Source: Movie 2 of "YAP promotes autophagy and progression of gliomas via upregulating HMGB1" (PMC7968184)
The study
The authors over-express the transcriptional co-activator YAP in human glioma cell lines by lentiviral transduction and ask what it does to autophagy, under basal and induced conditions, and to tumour growth.

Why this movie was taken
To follow autophagy continuously in living cells after induction. These are YAP over-expressing glioma cells (probably U251; the caption does not name the line), transfected with pEGFP-LC3 for 24 h and treated with rapamycin (200 nM), which induces autophagy. A separate movie shows vector control cells. Green is GFP-LC3: diffuse when LC3 is free in the cell, bright puncta where it is on autophagic membranes. Expression varies between transiently transfected cells. Single panel, widefield fluorescence on an EVOS FL Auto. Stated timing is one frame per 15 min for 6 h; the file has 29 frames, slightly more than that predicts. No clock or scale bar is visible in the frames seen.

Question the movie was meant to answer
How does the GFP-LC3 signal in these cells behave over several hours of rapamycin treatment?

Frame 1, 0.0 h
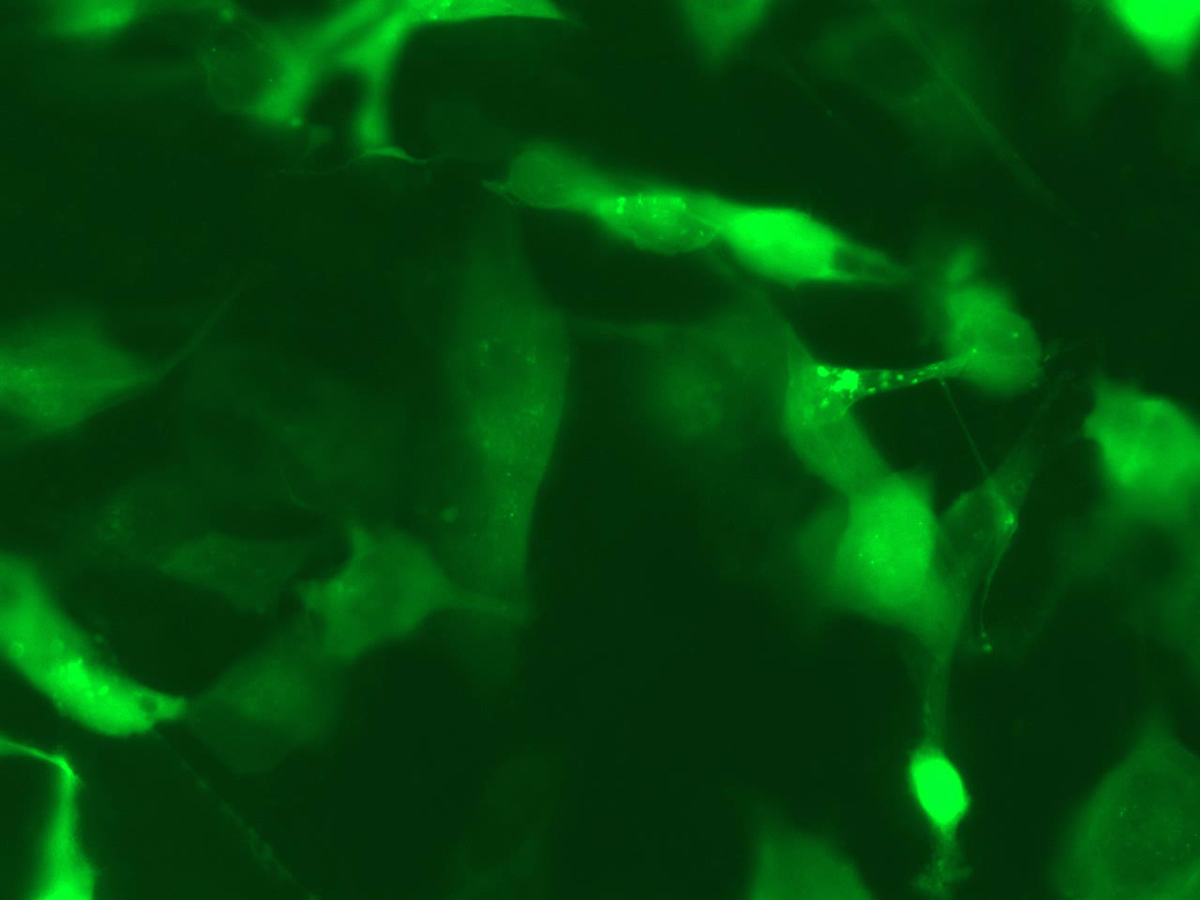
These are human glioma cells over-expressing YAP, the transcriptional co-activator that works mainly through TEAD factors, and they carry GFP-LC3 as a reporter of autophagy. When nutrients are plentiful, mTORC1 restrains the ULK1 kinase. Rapamycin inhibits mTORC1, which allows phagophores to form; cytosolic LC3 is then conjugated to phosphatidylethanolamine and gathers on their membranes as puncta. Autophagosomes then fuse with lysosomes, where acid quenches GFP and proteases degrade it. Puncta therefore reflect the balance between formation and clearance, and the experiment asks how that balance moves over hours when YAP is high.

At the start, most cells hold LC3 largely in its free form, spread through cell bodies and long processes. Autophagic membranes are probably already present in some: fine puncta dot the elongated central cell and one cell of the bright spindle-shaped group above it. The most heavily loaded cell packs large, clustered puncta beside its body and strings more along a thin process toward its neighbour. These could be accumulated autophagosomes, but GFP-LC3 also aggregates when over-expressed. Brightness differences between cells mainly reflect plasmid dose, and the small, very bright, compact cell may be rounded or stressed. Without knowing exactly when rapamycin was added, I can't separate basal puncta from early induction.

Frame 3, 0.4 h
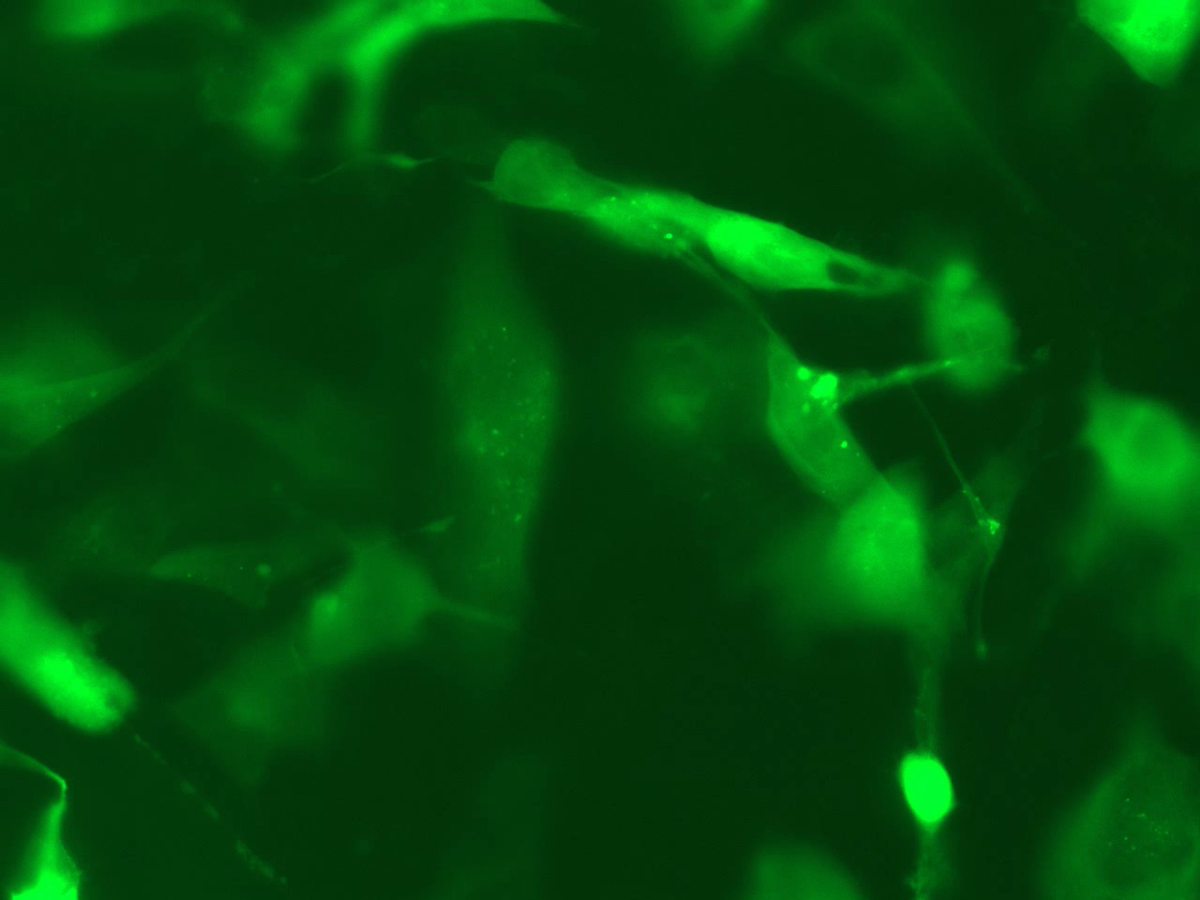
The autophagic compartment has changed little that can be trusted yet, and the firmest gain is in the narrow, dim cell at the left. It acquires one round LC3 body by 0.4 h, where nothing comparable lay before. It is too large for a single small autophagosome, so a vesicle cluster, an enlarged vesicle or an LC3 aggregate are all possible.

The heavily loaded cell seems to empty its process of LC3 puncta within the first 15 minutes, but focus moves upward at the same moment: the spindle-shaped group sharpens while the loaded cluster blurs into larger blobs. I therefore can't read this as inward transport or lysosomal quenching. A single bright punctum does become visible in its smooth body.

The elongated central cell shows somewhat more distinct puncta, and fine ones stand out in the large, dim cell at the lower right. That fits early induction, but the same focus change could reveal them.

A GFP-excluding vacuole in the spindle-shaped group becomes clearer, then flattens; its lack of LC3 suggests an endosomal or macropinocytic origin. The bright cell at the left retracts its tip, leaving a thin beaded strand, probably a retraction fibre, so cells remain motile.

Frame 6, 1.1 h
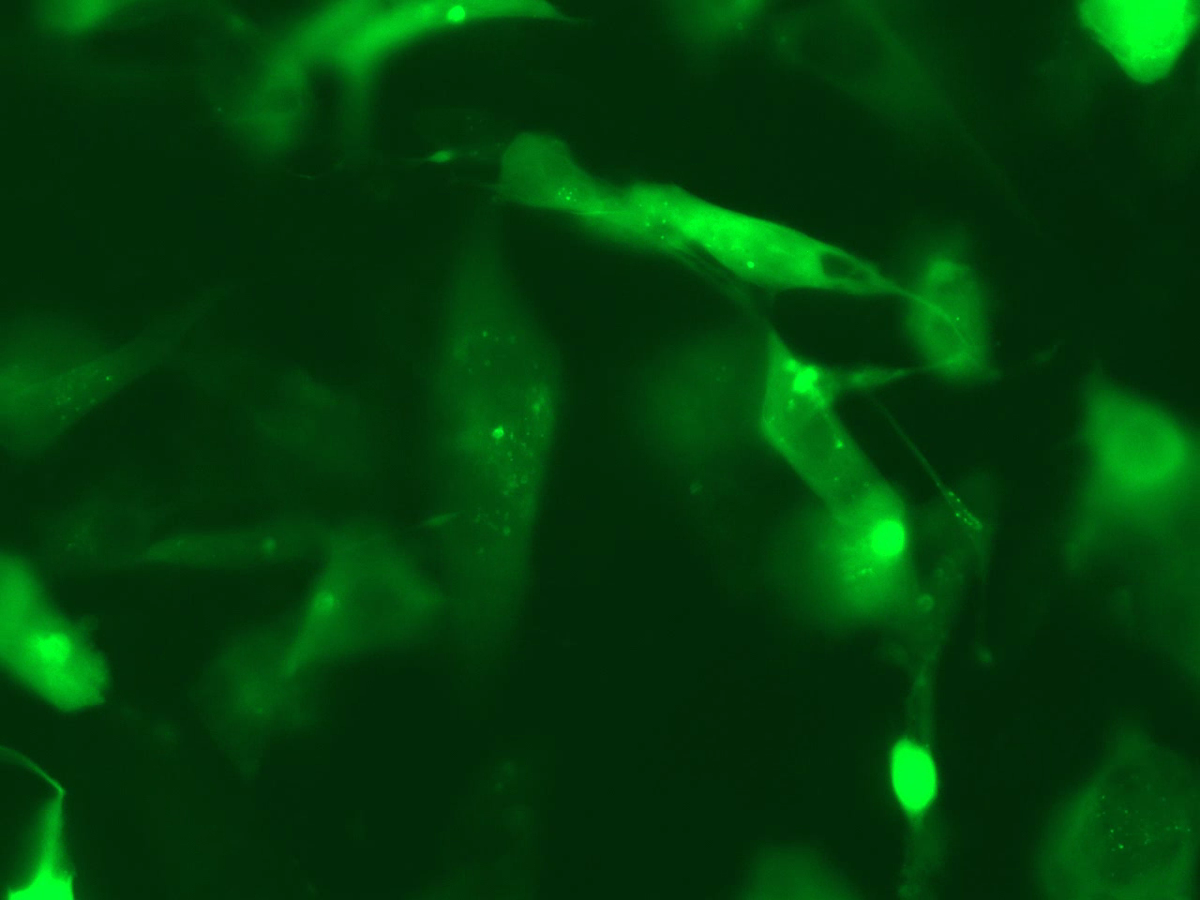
LC3 is now moving onto membranes in several cells, which makes rapamycin-induced autophagosome formation the likeliest reading. The elongated central cell has about twice as many distinct puncta at 1.1 h as at 0.4 h, some larger and closely grouped on one side. The spindle-shaped group gains puncta too, and the bright cell at the far left develops a cluster of large spots. Focus drops near 0.9 h and returns by 1.1 h, but 0.4 and 1.1 h are closely matched, so focus alone is a poor explanation.

The cell just below the heavily loaded one acquires a large round LC3 body within one interval, by 0.9 h, with small puncta beside it. It persists at 1.1 h, when its rounder look is probably defocus. The arched upper cell also shows a large bright spot at 1.1 h. These are too big for single autophagosomes, so they are probably clustered autophagosomes or GFP-LC3/p62 aggregates. In the narrow left cell the round body sharpens at 0.9 h into a small ring with a dark centre, which favours a vesicle there over a solid aggregate.

Puncta in the heavily loaded cell's process show at 0.9 h and blur again at 1.1 h, so they come and go with focus rather than with clearance. The compact bright cell shows no clear LC3 redistribution.

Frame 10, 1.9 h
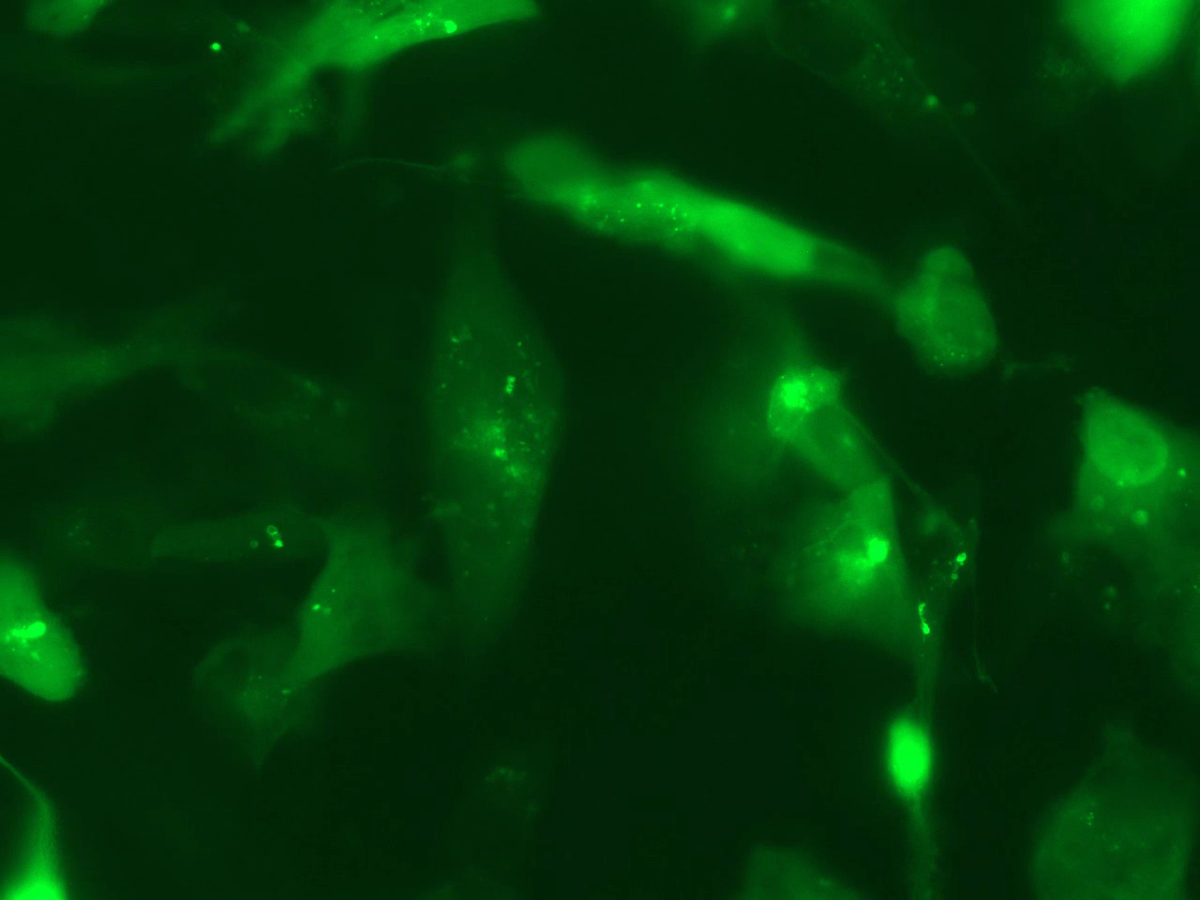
Autophagic membranes keep accumulating at first and then level off. Between 0.9 and 1.3 h, at similar focus, the elongated central cell roughly doubles its distinct puncta to about 45, and it still holds about 40 at 1.9 h, increasingly gathered around its middle. LC3 lipidation has thus probably outpaced clearance up to about 1.3 h, with the two closer to balance since. The dim cell at the upper right and the spindle-shaped group also show more puncta by 1.9 h, though focus moves down again just before then. The narrow cell at the left multiplies its LC3 bodies: a ring with a clear lumen at 1.3–1.5 h is joined by other bodies, which brighten to 1.9 h. These are probably enlarged or clustered vesicles rather than solid aggregates. A bright cluster above the compact cell also becomes visible and elongates.

The large LC3 body below the heavily loaded cell turns smaller and irregular amid fine puncta. Its earlier roundness was probably partly defocus, and clustered autophagosomes now seem likelier than a solid aggregate.

The heavily loaded cell withdraws its arm from its right-hand neighbour between 1.3 and 1.5 h. Its puncta then crowd into a compact cluster, probably through cytoskeletal contraction plus inward traffic. GFP-LC3 alone cannot distinguish faster formation from slower lysosomal clearance.

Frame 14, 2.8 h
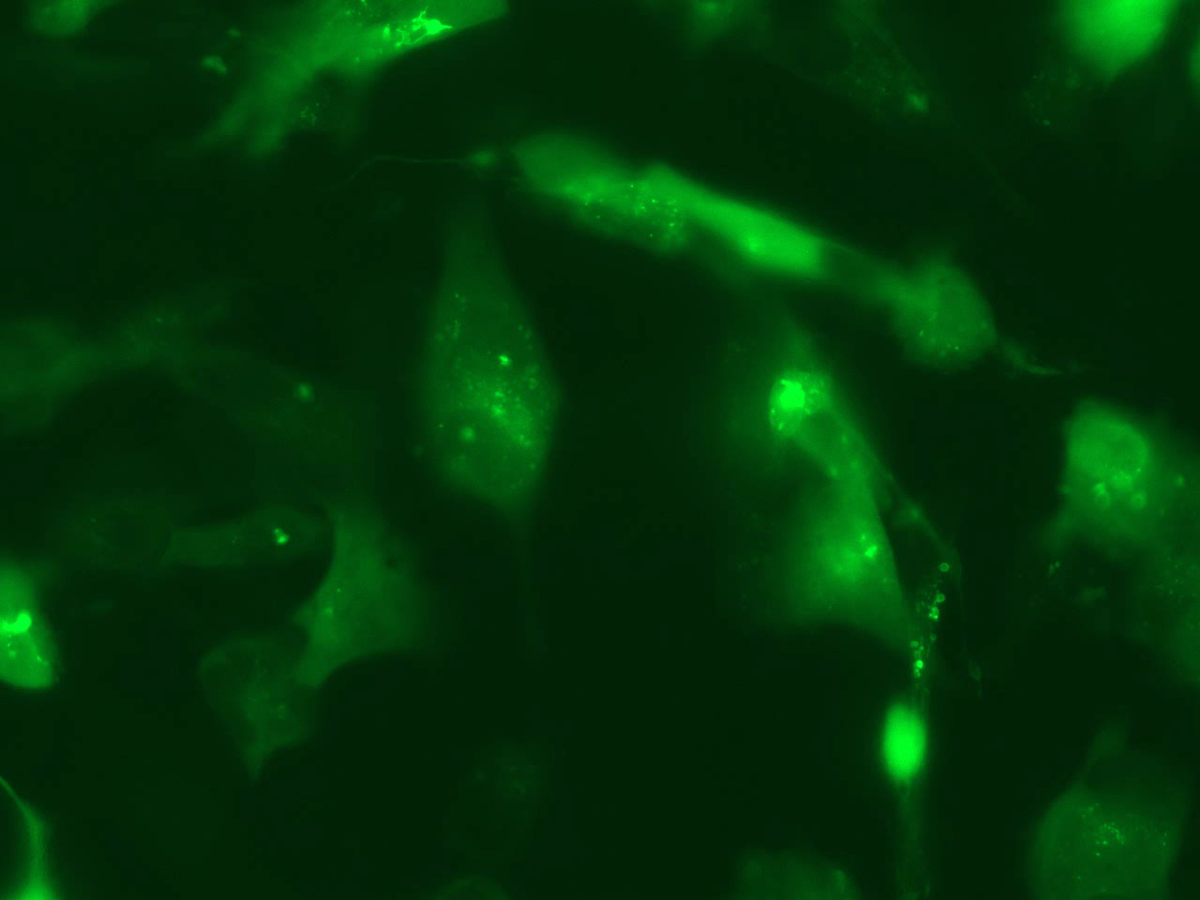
Autophagic membranes are mostly being remodelled rather than added. Puncta number stays level in the elongated central cell and across the field, so formation and clearance may be near balance. The most striking change is in the arched upper cell: its large, compact LC3 body sprouts short tubules at 2.6 h, and by 2.8 h a branching network of thin tubules radiates from it. Nearby puncta were sharp before the tubules appeared, so refocusing alone would not draw them. They resemble tubulating autolysosomes, but autophagic lysosome reformation normally begins when mTORC1 is reactivated (PMC7010707), which rapamycin should oppose; tubulation of an LC3-bearing endolysosome is another possibility. An inert aggregate is now unlikely for this body.

The cell below the heavily loaded one breaks up its large LC3 body: it becomes irregular by 2.4 h and only smaller spots remain by 2.8 h. This supports clustered vesicles over a solid aggregate, although some lysosomal clearance or a change in focus could contribute.

Above the compact cell, elongated clumps resolve into a string of separate, sharp-edged rings in the thin process, probably enlarged LC3-bearing vesicles.

The central cell draws in its lower end, shortening by about 40% and leaving a thin tail; this could concentrate puncta without new synthesis. The lower-right cell shows a clearer puncta cluster, perhaps partly through focus.

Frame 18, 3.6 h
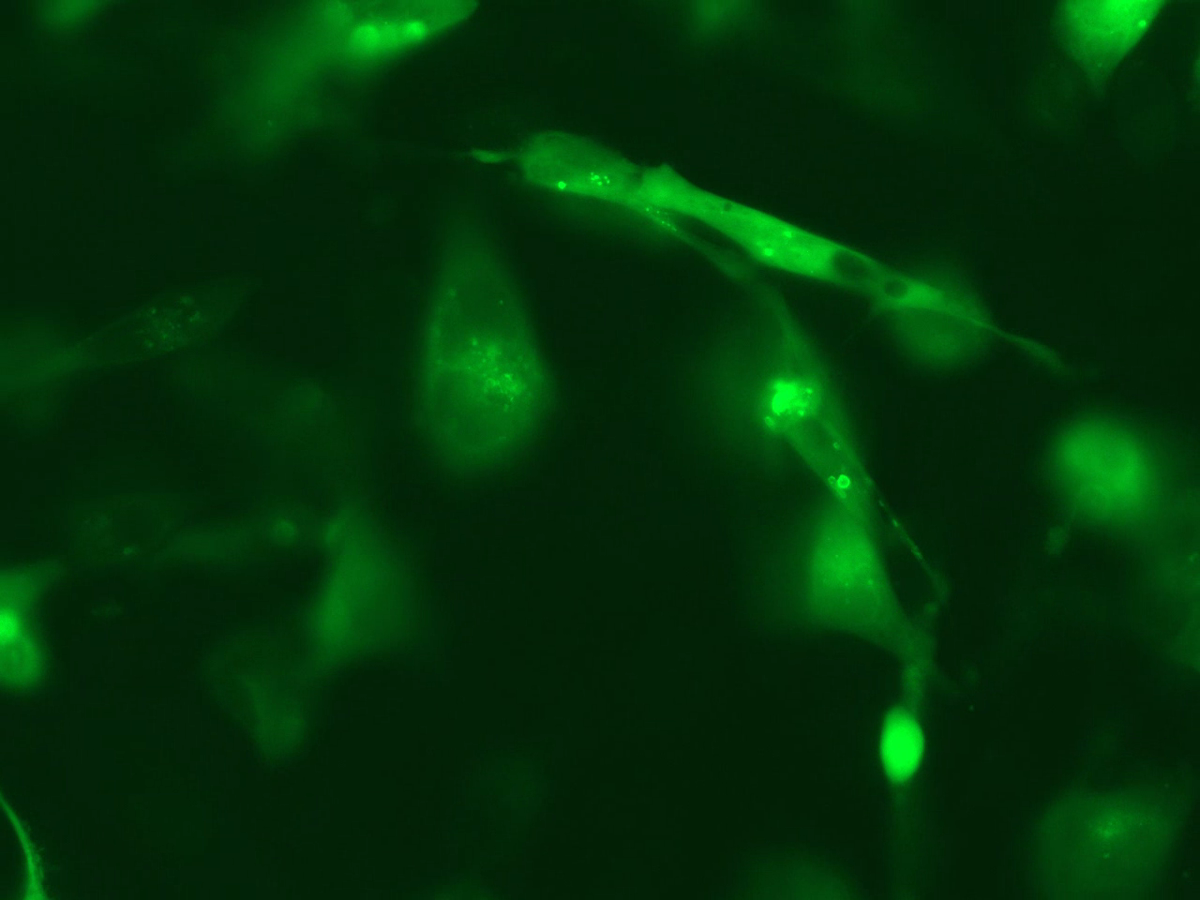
LC3-bearing vesicles are being reorganised in the best-focused cells. In the heavily loaded cell, several small LC3 rings lie beyond the main cluster at 3.0 h; by 3.2 h one with a clear lumen dominates. It widens slightly and its LC3 signal nearly doubles by 3.6 h, while smaller bodies stay beside it. Because focus is fairly steady over this stretch, fusion or added LC3 is likelier than defocus. Such a vesicle could be an amphisome or young autolysosome, but LC3 can also be conjugated onto single-membrane endolysosomes (PMC11361636).

The central cell finishes withdrawing its tail by 3.2 h and rounds its lower end, while its puncta gather into a compact, apparently juxtanuclear cluster. Dynein-driven traffic probably contributes, helped by cell shortening.

The bright spindle cell gains a second LC3 spot by 3.4 h, and a smaller GFP-excluding vacuole stands apart beyond its large one.

Focus jumped upward between 2.8 and 3.0 h, so neither the fall in visible puncta nor the dimming in lower cells is evidence of clearance. The arched cell's LC3 body blurs at the same moment, so whether its tubules retract, break off or persist cannot be told.

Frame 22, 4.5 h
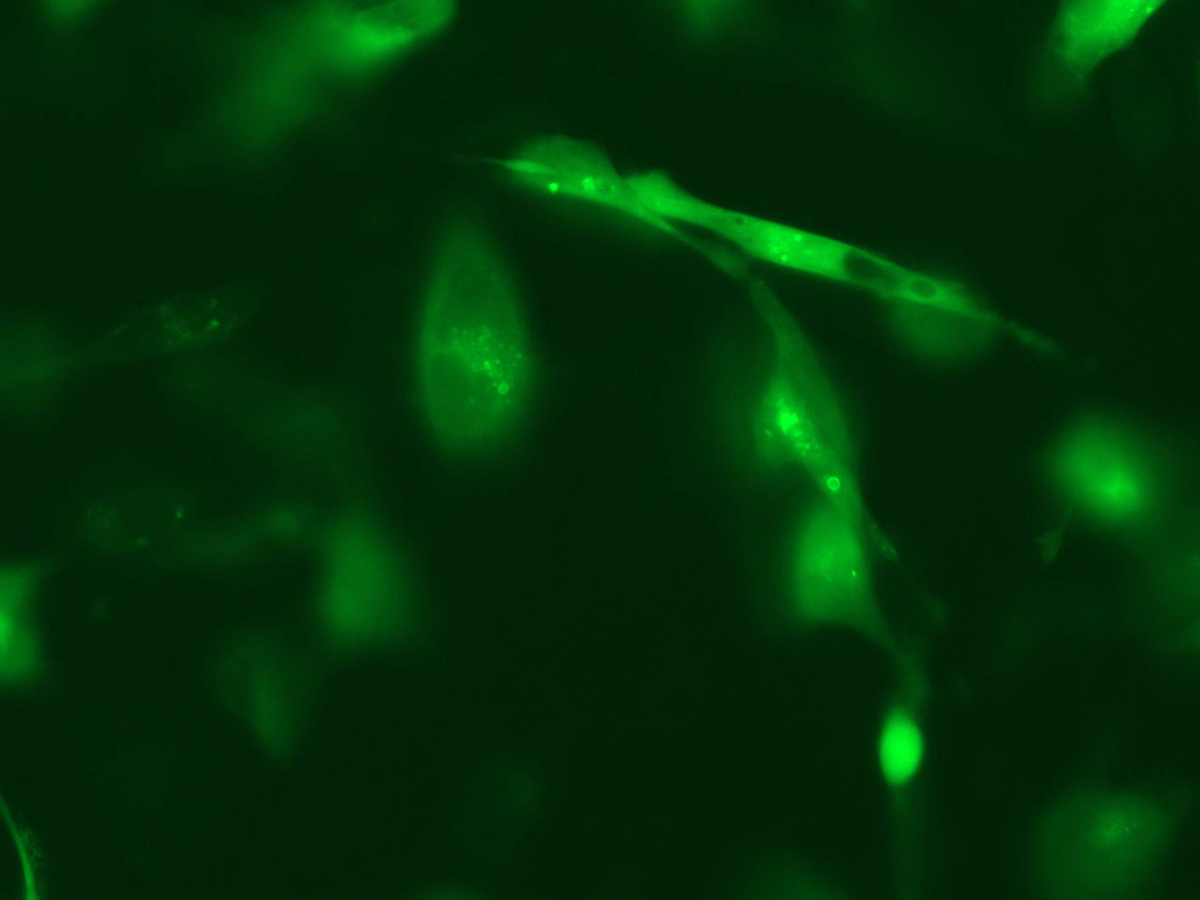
Large LC3-bearing vesicles are now stable in size rather than still growing. The heavily loaded cell has kept its ring for about an hour at nearly constant width. Its smaller companions crowd against it by 4.3 h and leave one clean ring at 4.5 h, which could mean fusion, though the ring gains no lasting width and they may simply have moved away. The central cell shows a rounded LC3 body with a paler centre at the edge of its puncta cluster from about 4.1 h. It persists to 4.5 h while neighbouring puncta stay sharp, so defocus is an unlikely cause. Such persistence could mean slow degradation or an LC3-coated endolysosome, since quick acidification would dim GFP enclosed inside, though less so on the outer face.

The bright spindle cell, in steady focus, increases its discrete LC3 spots from two to about four, so LC3 is still gathering on or into new bodies in at least one cell.

The heavily loaded cell also loosens its dense cluster into a trail of vesicles reaching toward the ring, while the thin beaded process beside it is largely pulled in, so shape change and traffic probably act together.

The spindle cell keeps its vacuoles; the smaller gains a brighter rim, either LC3 on its membrane or squeezed cytoplasm. Signal lost from the arched cell's spots is probably focus. I see no population-wide rise or clearance.

